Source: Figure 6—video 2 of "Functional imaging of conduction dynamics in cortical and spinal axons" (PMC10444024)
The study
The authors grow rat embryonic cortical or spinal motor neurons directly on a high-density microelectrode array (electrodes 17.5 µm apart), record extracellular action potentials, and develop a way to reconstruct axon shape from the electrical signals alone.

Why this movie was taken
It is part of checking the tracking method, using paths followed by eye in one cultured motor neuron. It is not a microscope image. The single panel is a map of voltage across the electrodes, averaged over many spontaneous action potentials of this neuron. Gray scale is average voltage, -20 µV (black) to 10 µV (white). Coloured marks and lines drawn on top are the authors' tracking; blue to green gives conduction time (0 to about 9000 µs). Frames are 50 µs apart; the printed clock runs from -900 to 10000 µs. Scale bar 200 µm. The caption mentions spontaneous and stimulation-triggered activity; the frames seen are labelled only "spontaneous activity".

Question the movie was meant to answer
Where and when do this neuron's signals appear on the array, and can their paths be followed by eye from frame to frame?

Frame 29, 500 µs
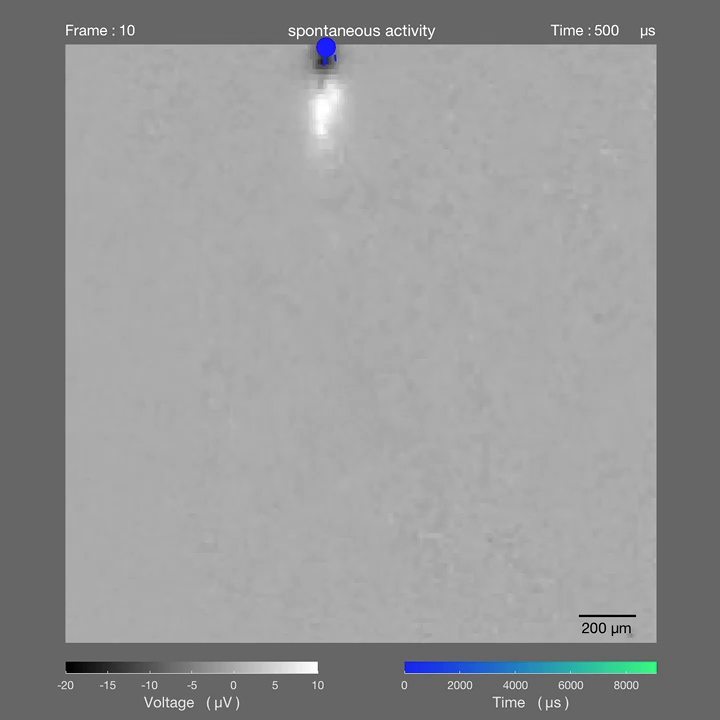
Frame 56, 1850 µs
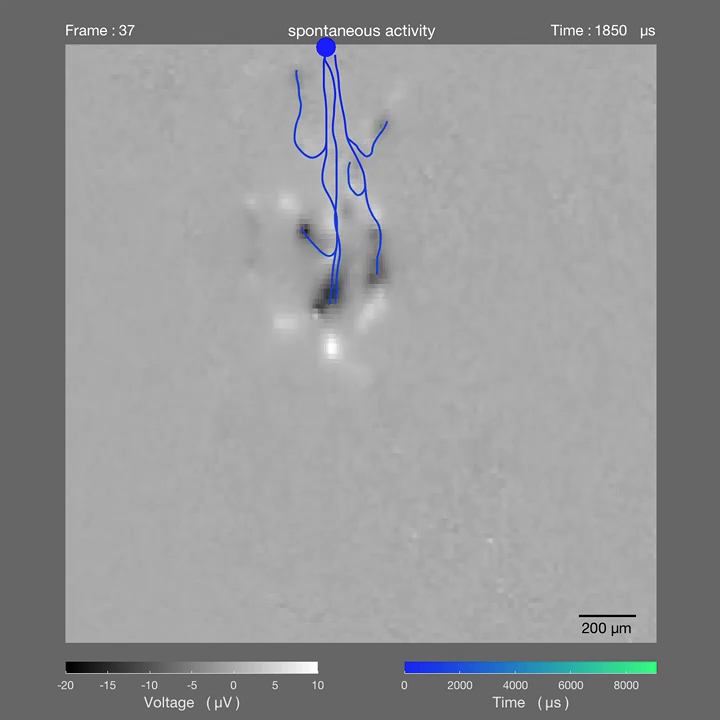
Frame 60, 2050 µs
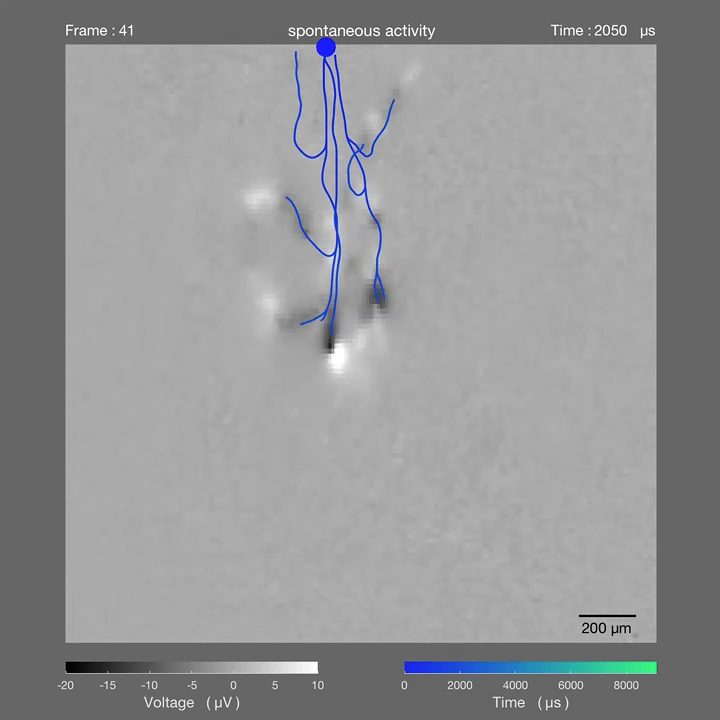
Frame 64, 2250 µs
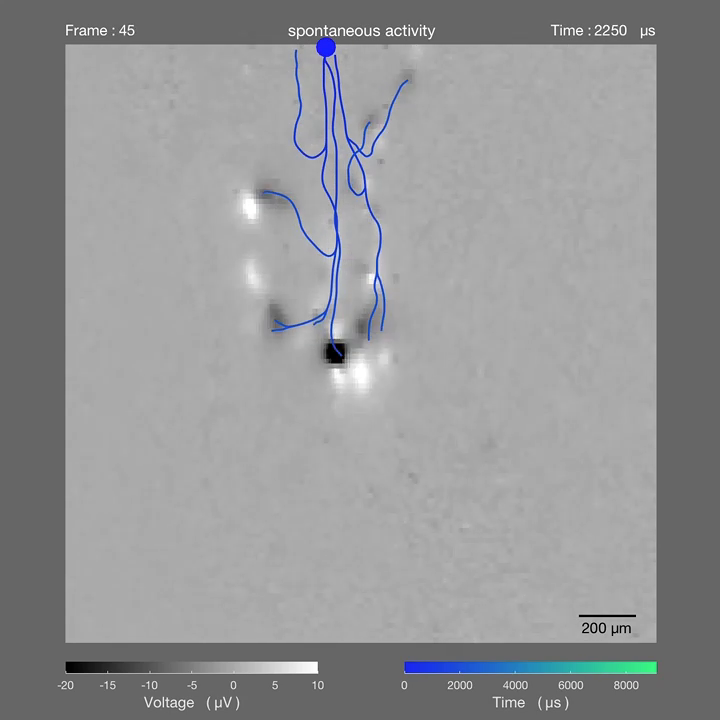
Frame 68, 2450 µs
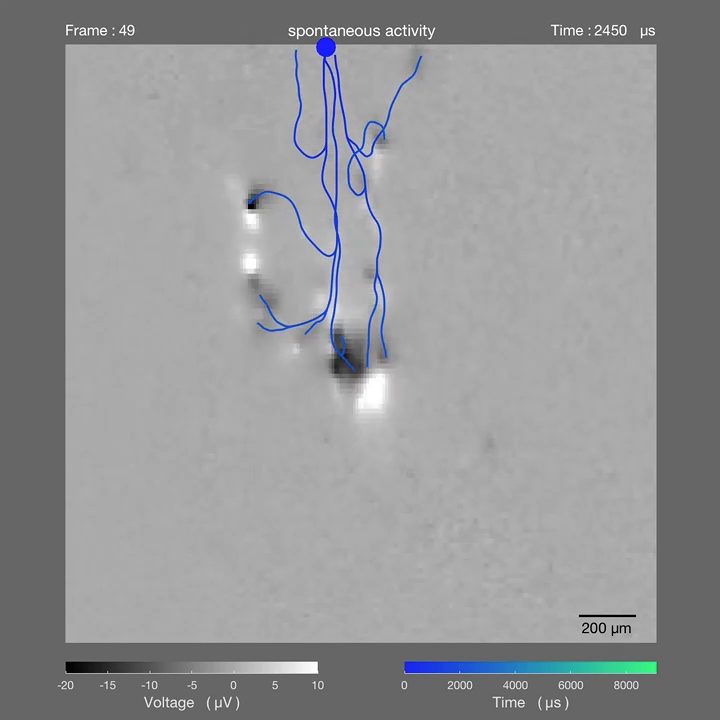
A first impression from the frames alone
Discrete positive islands appear over half a millimetre and about a millisecond ahead of the spike. At 950 µs a small separate positivity already sits roughly 0.7 mm beyond the main sink. It stays fixed at 1250 and 1600 µs, brightens by 1850 µs and becomes the strong sink at 2250 µs. A fainter island at 650 µs similarly precedes the site that is strongly positive at 1250 µs and a sink at 1600 µs. Passive current should decay smoothly ahead of the front, so islands separated by near-baseline stretches mean that current leaves preferentially, or is sensed better, at certain places. Inference: these are low-impedance loads such as branch points, varicosities or wider segments, or spots of close electrode contact. If they are loads, the extracellular map forecasts branch points before the spike reaches them.

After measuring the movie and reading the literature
One axon spot lights up before spikes arrive
In one cultured motor neuron, one fixed spot on the axon turns slightly positive about a millisecond before the averaged spontaneous impulse arrives from over half a millimetre away, and it does so again, with a shorter clear lead, when impulses are triggered elsewhere, including from the opposite direction.

The cause of this signal is untested: no anatomy, contact map or raw trace exists for the site. What can be counted is one clean island in one neuron, present in the spontaneous average and in 2 of 3 stimulation runs.

A spike travelling along an axon pushes current ahead of it, which leaves the membrane as a small positive signal outside. In a uniform axon this should be one smooth halo. The first reader saw separate bright spots far ahead, and the pixels agree. A group of electrodes at y≈347 reaches 0.87 µV at 950 µs (bin noise 0.16) and stays put. The stretch towards the spike is at baseline (0.05 µV). The spike is then 0.64-0.72 mm away and arrives about 1.05-1.2 ms later. A second, less isolated patch lies at y≈242. The brightening by 1850 µs is only the spike's normal leading edge.

The stimulation movie of the same neuron is the best control. In run III the island climbs from 0.14 to 0.98 µV over 4700-5400 µs before its sink. In run II the spike comes from the opposite direction and the island is clear from about 2550 µs, 0.6 ms ahead; earlier it is weak. In run I the stimulus artefact hides it until about 800 µs. One spike in a neighbouring trunk, 0.28 mm away, evokes nothing there, so simple field spread is unlikely.

Could it be better contact alone? In run II the early signal divided by the positive peak is 0.10-0.15 in 3 island rows, against a maximum of 0.051 in 45 other rows. That argues against it. But run III is not clean (13 of 45 other rows exceed 0.1), and early signal correlates with spike size (rho 0.49). Contact may contribute.

A load that drains current is my leading reading, at about 50%. A recurrent collateral is drawn leaving near the island, and a wave runs back from there. Against it, another drawn branch region lacks an island, early signal does not track local delay (rho 0.09), and simple cable models decay faster than the data. A narrow extracellular cleft with an opening is not excluded.

The claim that such maps forecast branch points is not supported. Neither other neuron measured shows a clear case.

The text searches and the figures opened (6, 6-supplement 1, 8) do not mention it. Models already show axon geometry reshaping local waveforms (PMC5617635). This is one example of a known kind, with an unexplained slow time course.

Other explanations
1. Better electrode contact at that spot, alone: about 13%. For: largest, clipped spike at the site; foot correlates with sink size (rho 0.49). Against: gain scales foot and peak equally, yet run II's ratio is raised in rows with unclipped positive peaks; sites at y 127-142 with similarly clipped sinks have no foot. Run III does not add a clean second test.

2. Restricted space: current runs in a cleft under cells or in a bundle and exits at an opening: about 22%. For: near-baseline gaps and small negative spots beside islands. Against: nothing decisive; untested.

3. Another faster fibre of the same neuron: about 5%. Against: monotone positive rise without its own sink, before spikes from two directions.

4. Filtering or averaging artefact: about 6%. On-chip high- and low-pass filters and sinc up-sampling are described; unfiltered data not available. Against: most large spikes have no precursor.

5. Slow current from the soma: about 4%. Against: the island also precedes an antidromic spike in run II.

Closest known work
Nearest: PMC5617635 (opened, passages): models of terminating and bifurcating axons. Same: axon geometry deforms the local extracellular waveform; a termination gives positive-then-negative. Differs: near a bifurcation zone they find only a tiny initial positive, and the passages read describe no fixed island a millisecond ahead. Left as new: one measured example of such a fixed early site, seen in spontaneous and triggered spikes.

PMC1239920 (opened, passages): theory that bends, diameter changes and sealed ends create stationary dipoles. Far-field theory, no single-axon map.

PMC5021702 (opened, passages): neuritic spikes on arrays have a prominent first positive peak. Waveform classes, no early islands in the passages read.

PMC10507124 (abstract only): positive spikes as return currents, in synchrony with or just before negative spikes.

PMC11970907 (abstract only): local discharge when spikes end at axon terminals.

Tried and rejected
Foot against local delay: no correlation (rho 0.09). Foot against sink size: rho 0.49, which favours contact in part. Random-site null in a quadrant holding real spikes: sd about 0.8 µV, 99.9th percentile 3.3 µV, contaminated; replaced by quiet periods at the island. First cable simulation: no useful foot at 1 ms. Run III ratio test: 13 of 45 other rows above 0.1, not clean. Run I: island mean equals flanking rows at 600-700 µs (4.05 against 3.88; 3.37 against 3.47), so not counted. Second island at y≈242: raised in III (0.216), not in II (0.039); direction or trunk unresolved. Automatic search in Figure 7-video 1: motor neuron 4 weak clusters (50 of 1135 bins; ratio 0.10-0.41), cortical 3 small clusters (20 of 908 bins; one with a meaningless negative ratio); not counted as repeats.

